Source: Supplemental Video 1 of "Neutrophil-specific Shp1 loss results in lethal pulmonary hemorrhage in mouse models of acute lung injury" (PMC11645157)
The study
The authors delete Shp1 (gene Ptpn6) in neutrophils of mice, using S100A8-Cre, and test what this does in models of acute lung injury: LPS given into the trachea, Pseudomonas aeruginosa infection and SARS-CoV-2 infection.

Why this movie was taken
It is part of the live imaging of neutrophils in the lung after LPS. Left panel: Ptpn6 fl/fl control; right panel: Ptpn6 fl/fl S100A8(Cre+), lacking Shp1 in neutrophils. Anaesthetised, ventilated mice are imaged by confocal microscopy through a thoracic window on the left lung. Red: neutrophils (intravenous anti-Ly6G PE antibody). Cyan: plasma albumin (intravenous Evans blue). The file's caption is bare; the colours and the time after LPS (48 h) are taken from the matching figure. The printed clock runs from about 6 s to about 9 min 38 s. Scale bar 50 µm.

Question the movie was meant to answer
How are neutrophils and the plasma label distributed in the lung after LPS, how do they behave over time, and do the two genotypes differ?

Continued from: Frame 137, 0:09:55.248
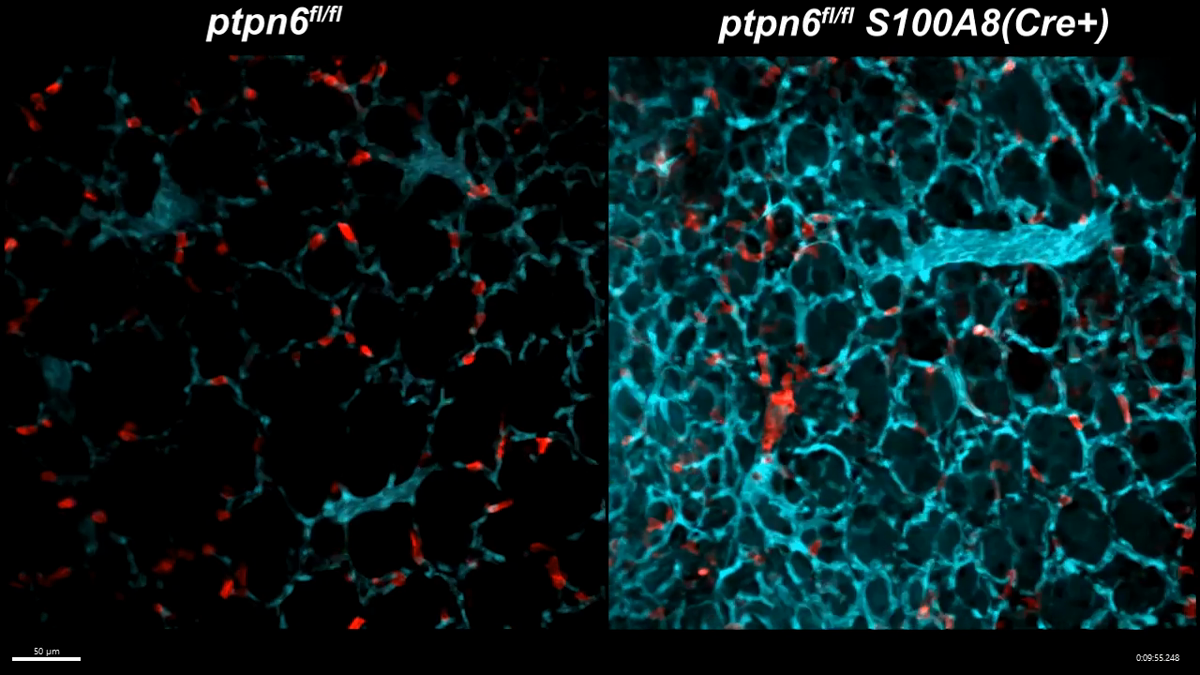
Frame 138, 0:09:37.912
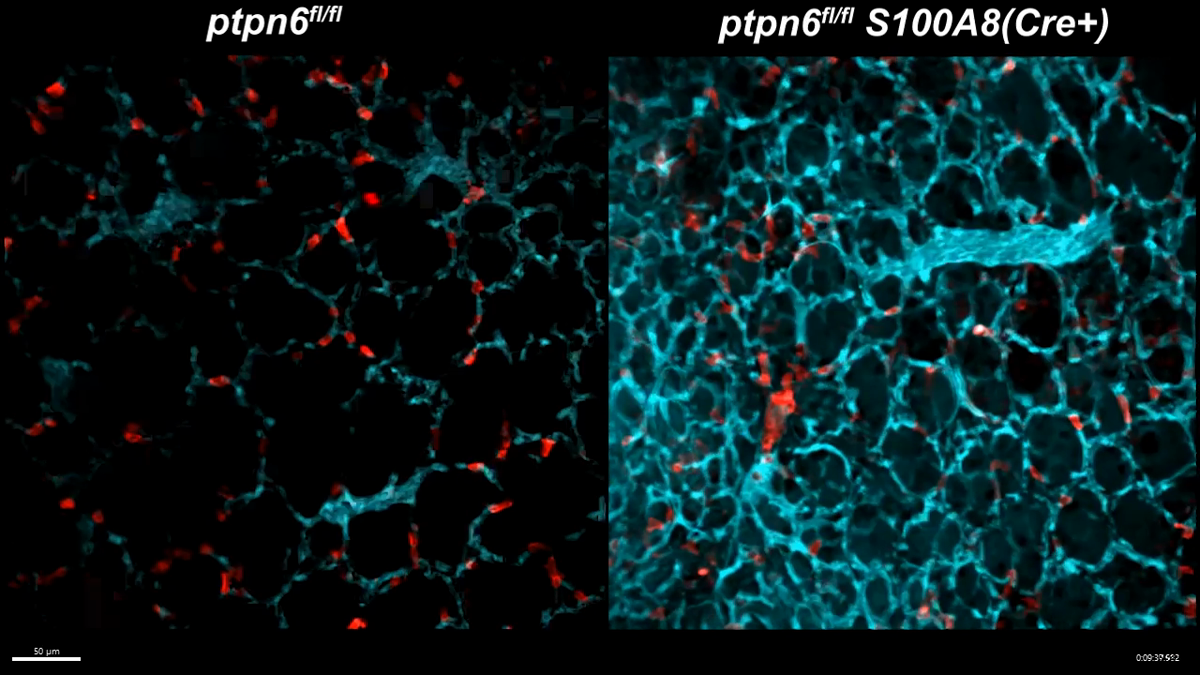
No new stretch of biology can be read here, because the last frame is a damaged image rather than a later or earlier moment. Its printed clock overlaps two times, about 9:38 and 10:00, and the control panel mixes cells in their 9:38 positions with blocky fragments: a neutrophil that had slid toward the lower vessel by 9:55 appears back at its old site. Gains or losses of control neutrophils here, including a bright cell beside the upper vessel, are therefore not evidence of release or arrival.

The Shp1-deficient panel is a repeat of its 9:55 image, as happens about once in four frames in each panel, so its sameness adds nothing to the case for a stable aggregate.

What can be trusted ends at 9:55: control neutrophils such as those beside the upper vessel and at the lower vessel's tip still in place, and the mutant mass still in its vessel.

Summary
Lung capillaries are often narrower than neutrophils, so neutrophils deform, stop and move on, which keeps a slowly transiting pool beside the alveoli. At 48 h after LPS, neutrophils of both genotypes did this. They appeared in septa within a few seconds, often as pale, stretched profiles that became compact, and left after variable stops. In the control one stayed at a vessel margin from about 6:40 to 7:58, small groups formed and dispersed (5:00 to 6:18, 8:15 to 8:54), and a few cells, such as one beside the upper vessel, never left.

The Shp1-deficient field held more neutrophils and a dense Ly6G-positive mass, apparently filling a vessel segment, from 0:06 to 9:55. The mass was retained but not rigid: its leading edge crept about 12 µm into the adjoining albumin-filled lumen by 5:35, and its side branch broke into separate cells. From about 5:30 a neutrophil crawled along that lumen at 4 to 5 µm per minute until it met the mass. In the large vessel nearby, neutrophils rolled along one wall at about 1.5 to 4 µm per second (2:15 to 2:37, 4:30 to 4:47, 5:43 to 5:52), so blood moved there. Faint albumin haze in mutant alveoli brightened by about two-thirds, mostly between 2:20 and 6:00.

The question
The movie answers partly. At 0:06 the mutant field has about 100 Ly6G-positive profiles besides the mass, against about 40 in the control, with brighter septa and alveolar haze. The control count rises to about 65 by the end, mostly on the dimmer side of the field, so focus may contribute. Single-cell behaviour does not differ: about half of the initial positions are still occupied after two minutes in both, and newcomers that stop for at least 13 seconds stay for a median of about 40 seconds in both. The difference seen is therefore number and a persistent intravascular aggregate, not slower turnover of individual cells. Greater permeability is suggested but not shown. Haze rose more than vessel albumin did (about 20%), but it fell in some alveoli and the focal plane shifted, while control air spaces lie at the display's zero. One field each cannot establish a genotype effect. The final frame is damaged and was not used.

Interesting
1. The mutant mass may be a neutrophil plug that locally obstructs blood and grows as cells crawl onto it. Its persistence, creep and the single crawling cell are clear; its composition and effect on flow are not. Labelling platelets, fibrin and extracellular DNA, tracking fluorescent red cells, and blocking integrins or giving DNase would test what holds it and whether it stops flow.

2. Control neutrophils seem to reuse particular stopping points: a site beside the upper vessel refilled by about 1:02, and the tip of the lower vessel, empty from about 5:00, was refilled by 5:48. Narrow or adhesive segments could cause this. I am fairly sure that sites refill, but not that they are preferred. Tracking sparsely labelled cells, mapping capillary width and ICAM-1, and comparing with random site occupancy would test it.

3. Rolling is reported not to occur in the pulmonary microcirculation [PMC11615809], yet three events followed one wall of the large mutant vessel in the same direction. No comparable control vessel is in view, so this may reflect vessel size or inflammation rather than Shp1. Faster imaging of size-matched vessels in both genotypes, with selectin blockade, would tell.

